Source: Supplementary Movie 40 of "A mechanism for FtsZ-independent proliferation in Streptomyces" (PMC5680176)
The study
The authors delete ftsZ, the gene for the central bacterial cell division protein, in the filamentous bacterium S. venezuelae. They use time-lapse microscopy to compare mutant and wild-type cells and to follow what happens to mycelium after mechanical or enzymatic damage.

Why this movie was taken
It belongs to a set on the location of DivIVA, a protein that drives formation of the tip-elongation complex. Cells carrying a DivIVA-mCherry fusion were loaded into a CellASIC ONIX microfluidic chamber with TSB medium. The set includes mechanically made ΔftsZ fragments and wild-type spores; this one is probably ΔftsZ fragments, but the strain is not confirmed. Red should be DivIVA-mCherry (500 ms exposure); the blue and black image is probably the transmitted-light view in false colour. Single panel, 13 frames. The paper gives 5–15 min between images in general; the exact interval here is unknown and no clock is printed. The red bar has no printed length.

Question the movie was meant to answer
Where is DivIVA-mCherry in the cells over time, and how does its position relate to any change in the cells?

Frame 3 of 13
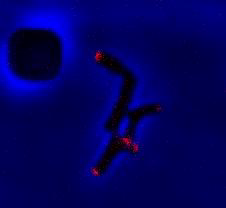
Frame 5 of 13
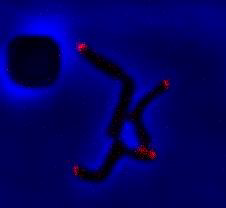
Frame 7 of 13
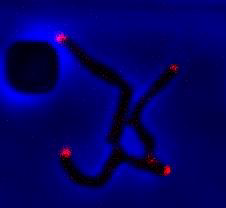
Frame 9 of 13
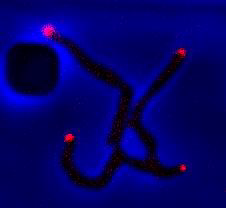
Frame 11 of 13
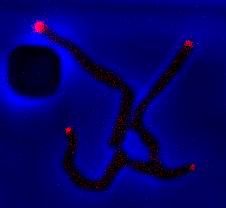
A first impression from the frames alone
A growing tip appears to stall at a neighbouring hypha and lose its DivIVA cluster, while other tips continue. Seen: two DivIVA-mCherry clusters meet at the crossing. One moves on at the head of a hypha. The other lags, is weak by frame 7 and is gone from frame 8, when the arm behind it has bent and stopped lengthening. No second hypha emerges later. Known: DivIVA holds the polar growth machinery, and clusters normally persist at growing tips. Inference: blocked extension may disassemble the tip complex, a mechanical feedback onto polarity. Loss of focus or passage above or below the neighbour remains possible.

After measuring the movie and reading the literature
One crowded bacterial tip loses its DivIVA cluster
In one movie of regrowing Streptomyces fragments, 1 of 5 growing tips loses its cluster of the tip-organising protein DivIVA after two tips meet, and no further growth from it is seen; 3 of 3 tips that met an obstacle in the two other close-up movies kept theirs, so contact alone does not explain it, and the cause is untested.

What cannot be tested comes first. There is one focal plane, one colour for DivIVA and no label for wall growth, and no calls remain. The control that could be run went against a general rule: in the two other close-up movies, 3 of 3 obstacle encounters kept the cluster. In Movie 38 one tip crosses its own hypha and another passes a pillar; in Movie 39 a tip meets a pillar, dims by about 30%, bends aside and recovers.

What is seen is one event, 1 of 5 tips in this movie. A ΔftsZ fragment lies beside a shorter piece putting out a side branch; images are 15 min apart. By frame 4 two tips occupy the same spot in projection. One cluster then leads a hypha. The other falls from 4565 to 2706 to about 1000 units over frames 6-8, reaching the level of hyphal body signal, while three other tips brighten. No new hypha emerges beyond the crossing in 90 min, and the four remaining axes gain 32-48 px.

Several measurements weaken the story. Free tips also dim by half or more and recover: the leading tip falls from 7656 to 3056 and returns to 7891. Junction signal rises again in frames 12-13, above the brightest body disc, although a known crossing gives a similar glow. The arm's plateau at 48-56 px would occur even if the arm continued past the junction, and its chord/length ratio is flat, so progressive bending was not measured. The clusters merge at frame 4, so which tip was lost is uncertain: straight continuity favours the arm, widths and brightness ratio favour the branch. One wide-field contact in Movie 37 is unresolved; the others inspected there and in Movie 36 showed no clear loss, but the fields were not fully scored.

My reading: one tip probably stopped and its DivIVA dispersed (about 0.7). Mechanical block is a possible cause (about 0.25), no better supported than spontaneous arrest or competition between tips. Stop and loss cannot be ordered.

The paper prints this movie in Fig. 4b, with the crossing after the cluster has gone, but discusses regrowth only in the passages read; the supplementary figure pages were not viewed. The nearest opened result is fungal: confined Neurospora tips stop as the Spitzenkörper marker disperses, while Candida tips keep theirs at obstacles. What is left as new is a single bacterial example, useful as a prompt for dead-end channels with z-stacks.

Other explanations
The first probabilities below answer different questions and do not sum to one.

1. Tip passed out of focus, or the cluster merely dimmed. For: the leading and lower tips here dim by 50-60% and recover; a Movie 36 tip dims at a crossing in frame 8 and a cluster is seen beyond it in frame 9; junction signal rises in frames 12-13. Against: nothing emerges in 90 min; the Movie 38 crossing stays bright. About 0.2.

2. Identity swap at frame 4: the arm runs on as the lead and the side branch is lost. For: lead width 8.5-9.5 px is nearer the arm (9.5) than the upstream branch (7-8); the brightness ratio is 1.32 before and 1.31 after; the arm plateau is then trivial. Against: branch and lead are collinear and O-B grows steadily (27.9, 35.1, 44.0, 52.4 px). About 0.4. A tip is still lost, but 'arm blocked by neighbour' reverses.

3. Clusters merged or DivIVA went to another tip. For: the small fragment's outer tip jumps 4045 to 6838 in frames 7-8. Against: the leader falls in that step; other tips rose too. About 0.1; compatible with a real stop.

4. Spontaneous arrest, or competition between tips, unrelated to contact. For: contact is not sufficient elsewhere (3 of 3 kept). Against: the timing. About 0.35, about as likely as mechanical block.

5. Field-wide bleaching, focus drift or scaling: unlikely, as three other tips brighten in frames 6-8.

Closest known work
Nearest opened: PMC8092280 (passages). Neurospora hyphae in 1 µm channels stop growing as the Spitzenkörper GFP-CHS-1 signal is lost and disperses. Same: a confined tip stops and loses its polarity cluster. Differs: fungus, engineered confinement, many cells. Left as new: one uncontrolled bacterial example, with DivIVA.

PMC4371639 (opened, passages): the Candida Spitzenkörper moves to the point of contact and the tip follows the barrier; cluster retained, as in Movie 39.

PMC3297577 (opened, keyword passages only): Streptomyces DivIVA foci split from tip foci; my keywords for arrest, stop, obstacle and disappear gave no passage on tip loss.

PMC12585849, PMC13432765: listed only, not opened.

From memory, searched for but not retrieved: AfsK kinase and apical DivIVA disassembly; osmotic arrest of tips in S. coelicolor. Leads, not tests.

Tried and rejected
Arm-length plateau as proof of arrest: withdrawn, since a segment behind the junction plateaus either way. Progressive arm bending: not measured (chord/length 0.91-0.93). Pillar-centroid drift correction failed at frame 10; lengths between internal landmarks used instead. Residual junction glow as proof of a surviving focus: a known crossing gives similar values, so undecided. Matching this crop to the wide fields: no convincing match (best 0.73). Automatic linking in Movies 36 and 37 gave 40 and 13 'ending' tracks (of 110 and 37); those displayed were mainly linker failures, and not all were displayed, so no loss rate is quoted. Movie 36 is described as wild-type spores but looks like fragments; Fig. 4a labels what looks like the same field wild type.

